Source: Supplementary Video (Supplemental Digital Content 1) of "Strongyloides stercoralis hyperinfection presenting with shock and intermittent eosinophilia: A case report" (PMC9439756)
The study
The authors describe a 77-year-old woman with end-stage renal disease, admitted with abdominal pain, diarrhea and low blood pressure. Her records showed intermittently raised blood eosinophils, and earlier tests, including stool microscopy, had given no diagnosis. They report the further stool examinations, endoscopy with biopsy, treatment and follow-up.

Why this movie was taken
Five sets of stool specimens were checked by standard microscopy after admission, and this movie accompanies that examination. It is a single transmitted-light view of stool material, with no panels, labels, clock or scale bar in the frames seen. No fluorescent marker is mentioned; colours are those of the specimen or of any stain. The related still figure used MIF stain at ×200, but the paper does not say whether the movie has the same stain or magnification. The file has 148 frames; the real frame interval is not stated. The specimen was taken before antiparasitic treatment with ivermectin.

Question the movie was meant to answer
Does the stool specimen contain any organism, and if so, what does it look like and does it move or change over time?

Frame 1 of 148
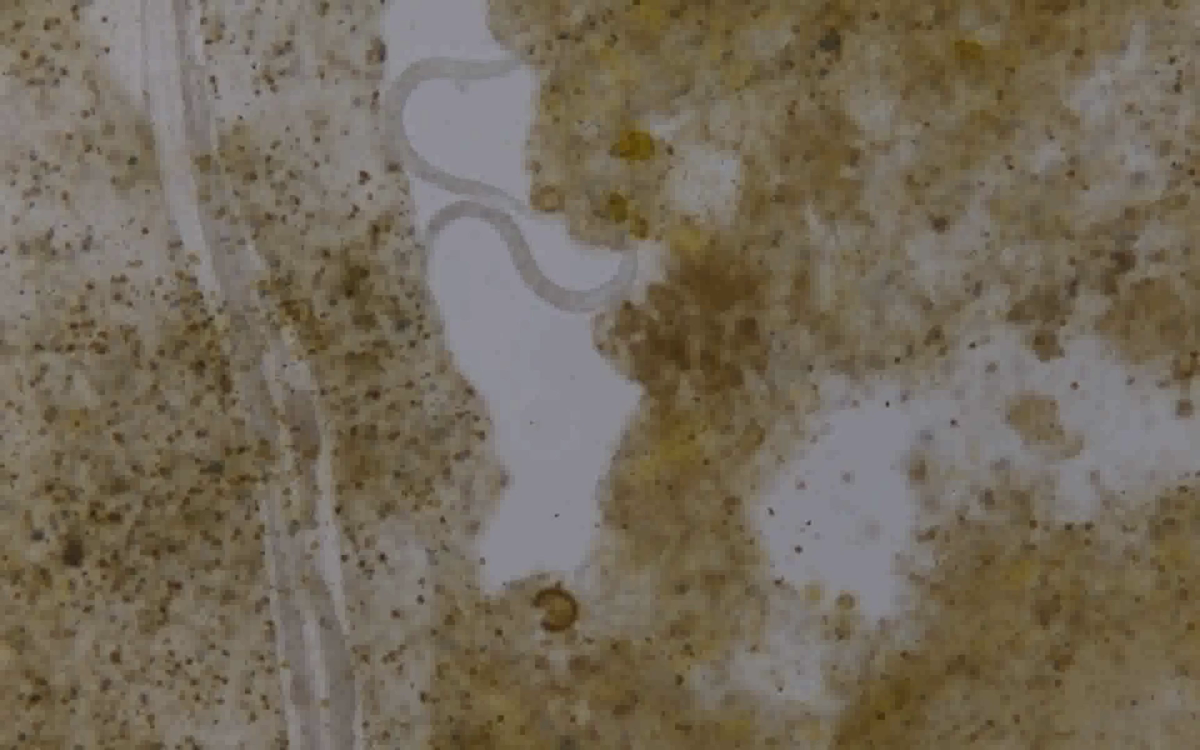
The stool specimen appears to contain slender, nematode-like larvae lying among digested food residue and particles. In a fluid-filled gap in the debris, two pale, smooth bodies of even width bend in wide curves, one C-shaped and one S-shaped; they come so close together that I cannot yet exclude a single folded animal. The long strands running beside them are more probably plant fibre, since they are stiffer and partly split.

A nematode has only longitudinal body-wall muscle. Contraction on one side, with relaxation opposite, bends the body against its pressurised fluid and elastic cuticle, and passing that bend along the body produces a crawling or swimming wave. The curves here fit such a posture, but a dead worm or a flexible fibre can also lie curved, so movement is the test.

Intermittent eosinophilia and later ivermectin make *Strongyloides stercoralis* the leading suspect. In that infection, females in the small-bowel mucosa lay eggs that hatch there, so larvae rather than eggs usually reach the stool. The mouth cavity, oesophagus and genital primordium, needed to confirm species and stage, are not resolved here. The clear gap might have been swept open by the animals, but it could equally come from the smear.

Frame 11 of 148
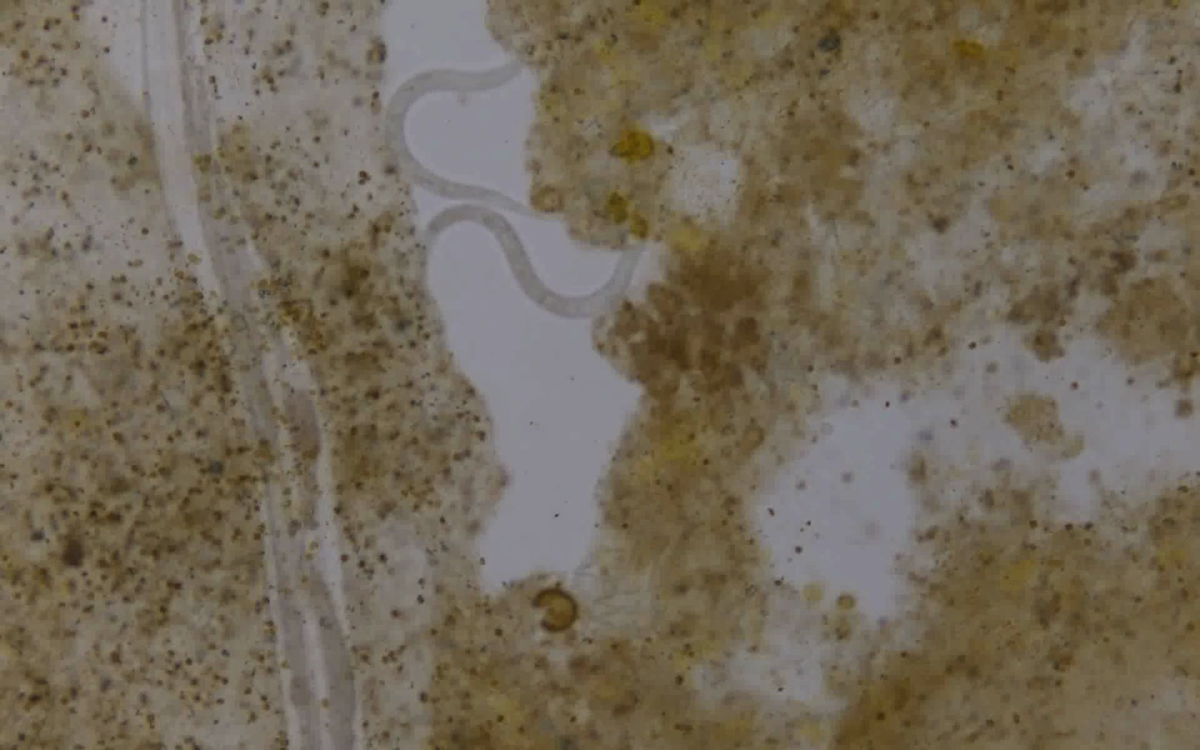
The pale bodies now give a first, weak sign of life: they shift posture slightly and gradually while the surrounding residue stays put. The upper body's free arm sinks by roughly half a body width and its bend re-forms lower, while its other end reaches further along the debris edge. The trough of the lower body deepens a little. Because neighbouring granules and fibre hold their positions, stage movement cannot explain this; slow local flow still could, since both bodies lie in fluid.

If they are living larvae, small differences in dorsal and ventral muscle tone would reshape a bend like this. No full wave travels along either body and neither leaves the gap, so this is not yet crawling or swimming. They may be sluggish, or this may be just a brief interval.

Two closely apposed animals now look more likely than one folded worm, as the upper body narrows toward the debris while the lower keeps its own outline, though the hidden ends leave doubt.

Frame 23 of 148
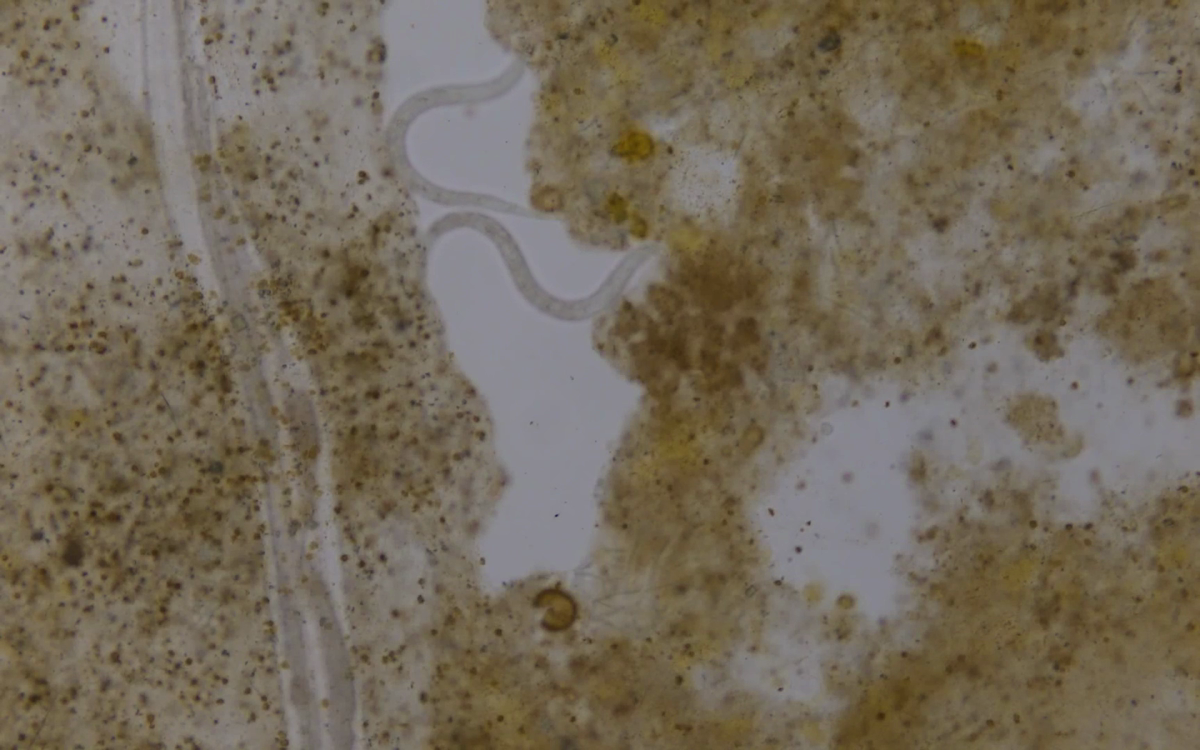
The larvae keep reshaping themselves slowly, and the case for living nematodes grows stronger. In the upper animal the free arm goes on sinking, while its end stays near the debris and now slopes up to meet it; its rounded bend re-forms lower. The lower animal's crest flattens a little and its arm beside the brown clump swings outward, opening the trough. These changes build up gradually in a consistent direction, with the surrounding residue fixed.

Unequal displacement along each body fits local changes in dorsal and ventral muscle tone working against the pressurised body cavity. Passive drift is less likely: tiny specks in the clear fluid also stay put, though they may be stuck to the glass. Both animals shift the same way, so one may be pushing the other, or weak flow may contribute.

The bends are adjusted where they lie, with neither animal clearly advancing. The upper body's end tapers finely, possibly a tail; the faintly mottled interior gives no diagnostic organs.

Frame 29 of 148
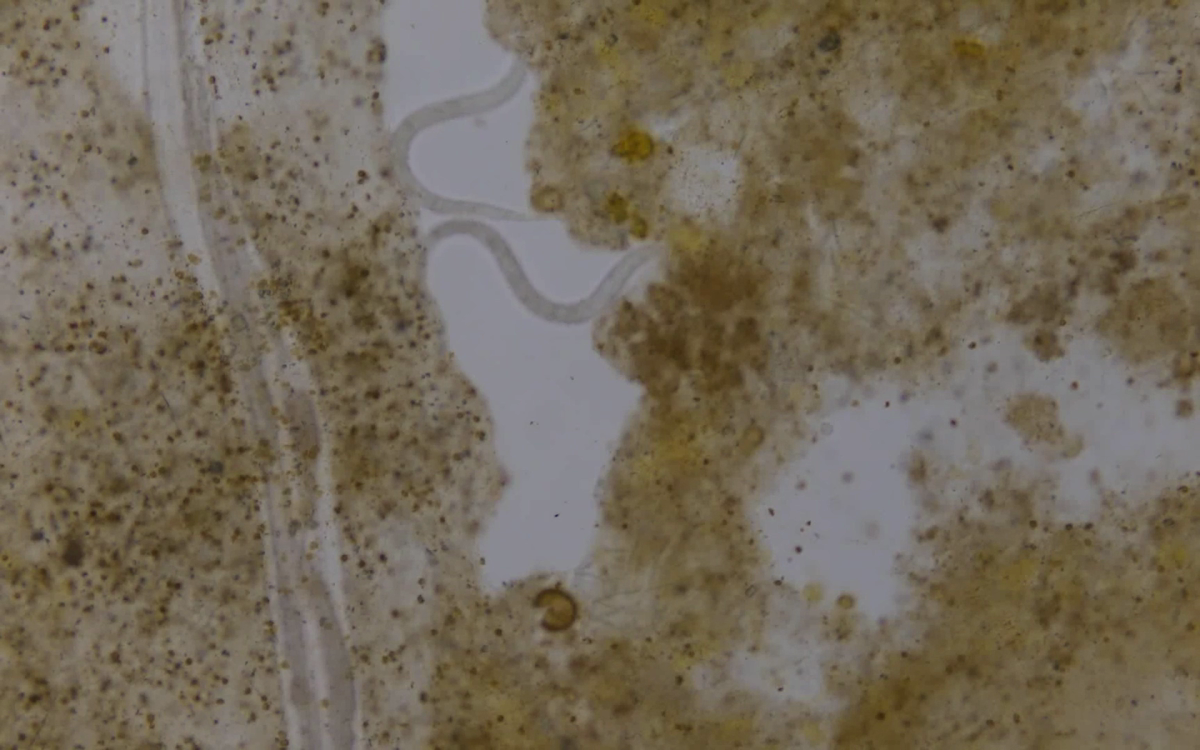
The upper animal is the more active of the two, now reworking its C-shaped bend faster than at the start. Its upper arm sinks by about half to two-thirds of a body width in about six frames, compared with about half a width over the first ten. Its other arm sinks less and flattens, and the rounded bend between them shifts down the debris edge toward the finely tapering end while the far end barely moves.

A bend shifting toward the tail is what a backward-travelling muscle wave would produce in a nematode trying to crawl forward, with contraction passing along one side. That is a guess, since head and tail are not confirmed and neither animal advances.

The lower animal changes less but in its own way: its crest drops by about a third of a width and its trough deepens slightly, while its end by the brown clump moves little. Its trough has been creeping away from the clump since the start, so it too may be passing a slow bend along its body. This unequal motion, with specks and residue still fixed, weakens the flow explanation further. The two bodies run nearly side by side at the crest, so contact could add to the movement.

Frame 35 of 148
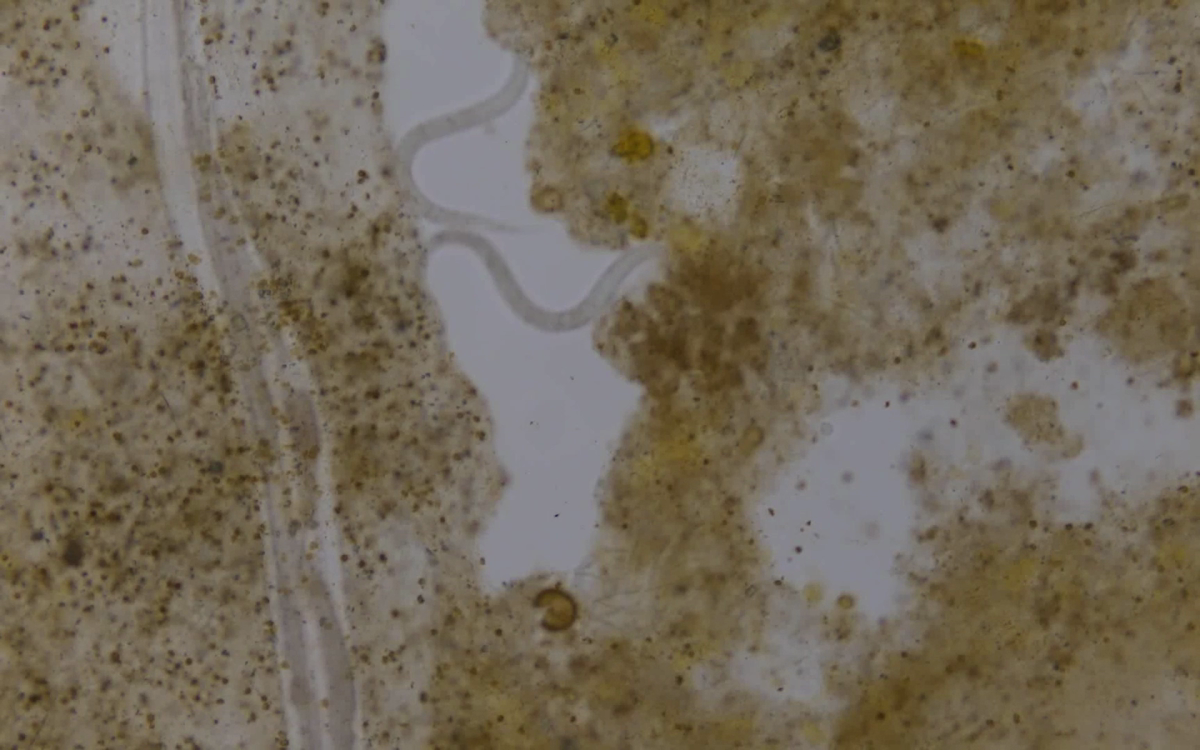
The upper animal's bend keeps shifting toward its tapering end, and that end now begins to pull away from the debris. Its upper arm sinks about another half body width and steepens, while the far end stays by the debris edge. The fine tip, which lay against the residue, drops and draws back into open fluid by roughly a body width, mostly late in the interval, though its faintness could exaggerate the retreat.

A trailing tail would behave like this if the bend were passing backward while the body was drawn toward a head hidden in the debris above. The body's granules do shift that way relative to the debris edge, by about a quarter of a body width, which agrees with the earlier crawling guess but is a very small advance.

The lower animal responds more clearly than before: its crest sinks nearly half a body width and its trough moves sideways and down by at least as much, while its end by the brown clump hardly moves. The two bodies now lie close enough to touch at the crest, so a push is possible. However, the trough lies well away from that contact and moves as far, so a bend of its own passing away from the clump is the better explanation.

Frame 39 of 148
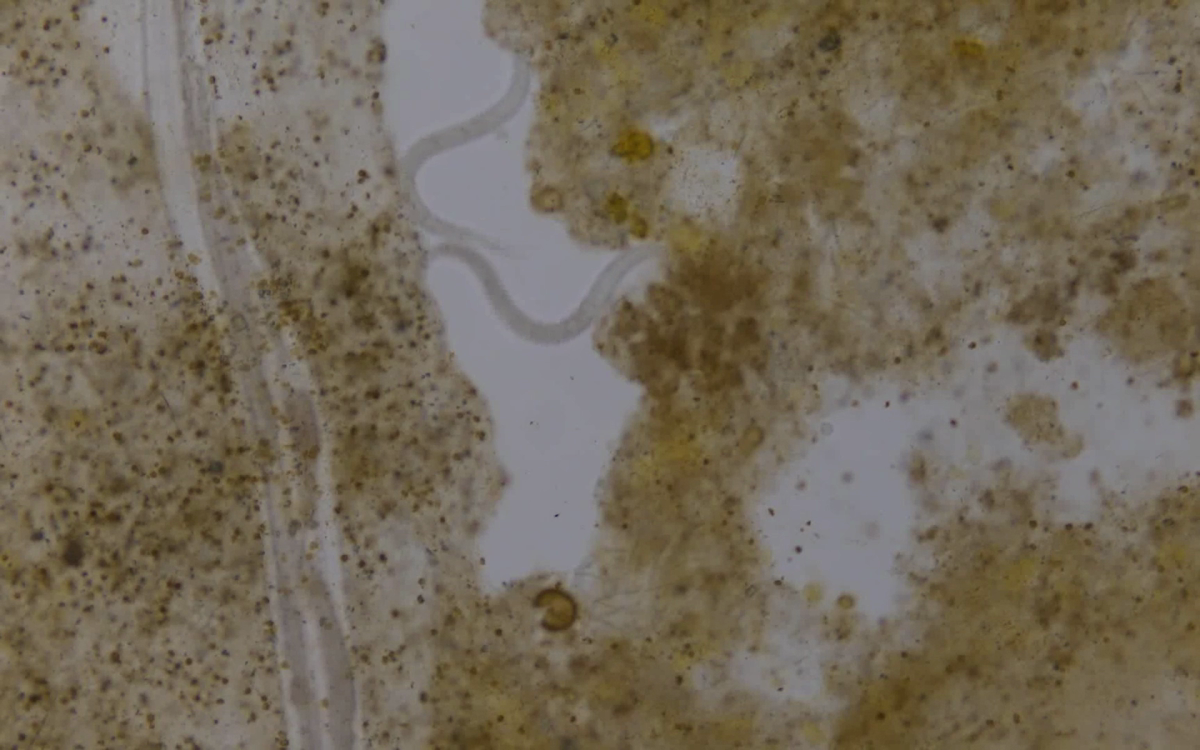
The upper animal keeps drawing its fine tip back into open fluid and down, supporting the idea that this end is a trailing tail. The tip drops by roughly a body width and shortens its reach slightly, its rounded bend slides a little further down the debris edge, and the upper arm steepens just below the far end, which barely moves. With that end held, contraction of the body-wall muscle on one side could be tightening the bend there. Head-first advance remains unproven.

The lower animal now moves more than before. Its crest and trough both sink by over half a body width, while its end at the brown clump stays put and the stretch beside it curves the opposite way from the trough. A trough that moves away from one end while the next, opposite bend forms behind it is what dorsal and ventral muscle taking turns would produce, so this animal is probably undulating too. Pressure from the neighbour's tail beside its crest could add to the movement there, but cannot easily explain the new curve at the other end. Because the tail tapers separately above that crest, two animals rather than one folded worm is now the much better reading.

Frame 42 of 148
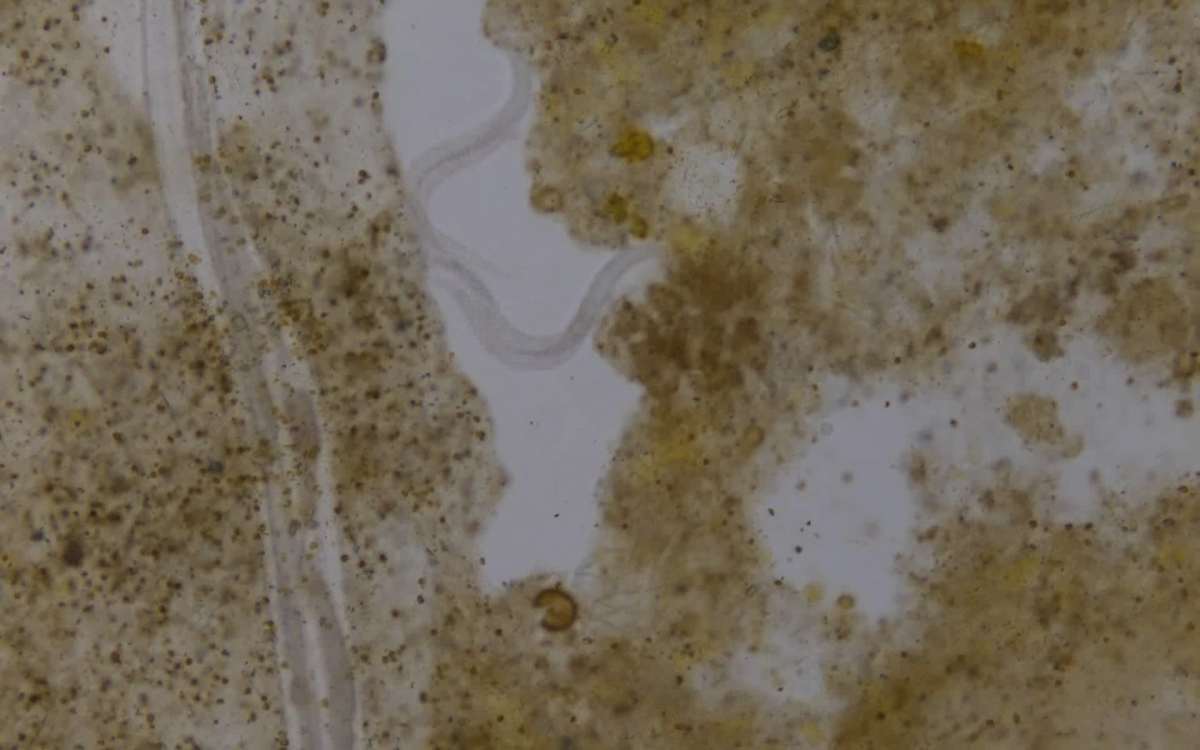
The larvae speed up together and make their fastest posture change so far, with the largest step at the end of the interval. The upper animal's near arm sinks by about a body width in three frames and its bend slides down the debris edge, while the lower animal's trough deepens by a similar amount. The far upper end and the end at the brown clump stay held, and the residue does not move, so the bodies are flexing between anchored ends rather than drifting.

A burst of one-sided body-wall muscle contraction in the upper animal probably drives its part of this. The lower animal's trough was already moving away from the clump and now does so faster, so it may be contracting as well, or its neighbour may be pressing on it where they meet. The doubled outlines seem to be two postures overlaid in one frame, so the bodies have not widened.

The tail and the neighbour's crest now merge visually where they meet. I was too confident at frame 39 about two animals: it remains the better reading, but one continuous worm is again possible until the outlines separate.

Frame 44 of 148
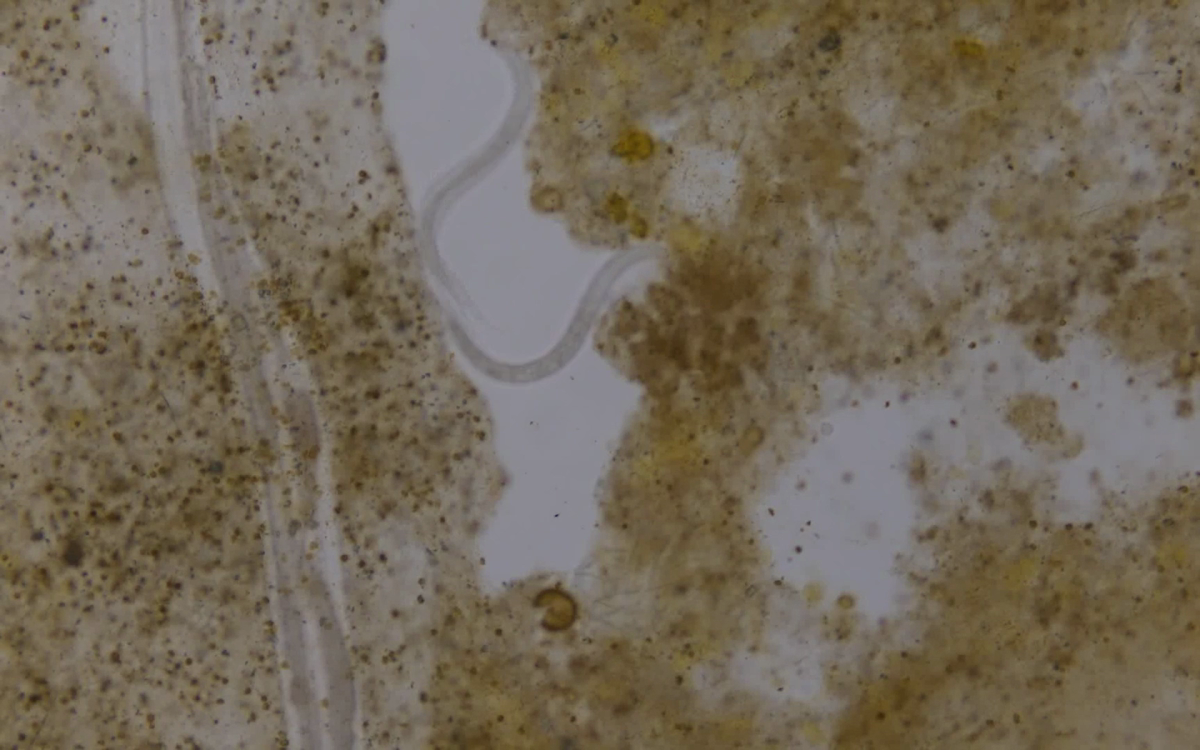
The larvae finish the movement that the previous burst began, still in the same direction and still fast. The upper animal's bend slides further down the debris edge as its arm sinks by about another body width and its fine tip drops and draws in toward the debris, coming to lie along the inner side of the neighbour's trough. The lower animal's trough deepens by most of a body width and rounds into a plain U, losing its visible crest where it meets the debris. The ends at the upper debris and the brown clump barely move, so one-sided body-wall contraction against held ends still explains this best. In the lower animal the bend has passed further from the clump, which fits its own muscle wave; the nearby tail could be adding to it.

With the doubled outlines mostly gone, the tip again tapers separately beside a wider body. This favours two animals, but their contact at the debris edge still hides the lower one's end. No net advance is shown.

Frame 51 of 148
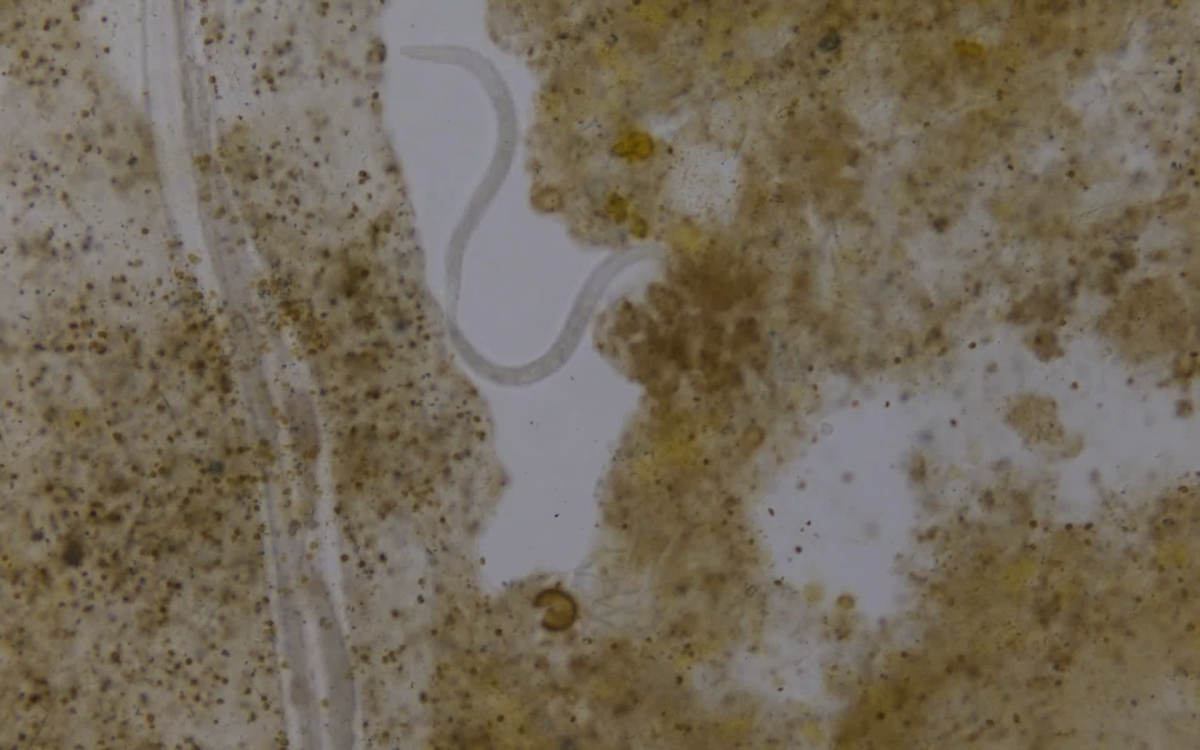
The upper animal frees its far end and reaches into open fluid, behaving like a living nematode that leads with its head. That end, previously at the debris edge, curves out across the gap by about four body widths, quickly at first and then more slowly. Meanwhile the bend lifts off the opposite debris edge and straightens, and the fine tip settles against that edge where it meets its neighbour. The rear half mostly swings sideways rather than following forward, so the bend is passing off the tail as the body uncurls, probably with dorsal and ventral muscle taking turns; head-first crawling is not yet shown.

The front quarter to third of the body is paler than the granular stretch behind it, although just as wide, as expected where an oesophagus gives way to the intestine. This makes the leading end the probable head, although no mouth is resolved.

The upper end is therefore not fixed in the debris, as I had assumed earlier. The lower animal barely moves and keeps its U as the tip swings away, so continued pressing by that tip is not needed to hold the shape; its own muscle tone or contact with the residue may do so. Two narrow ends now meet at a pinched junction, making one continuous worm less likely.

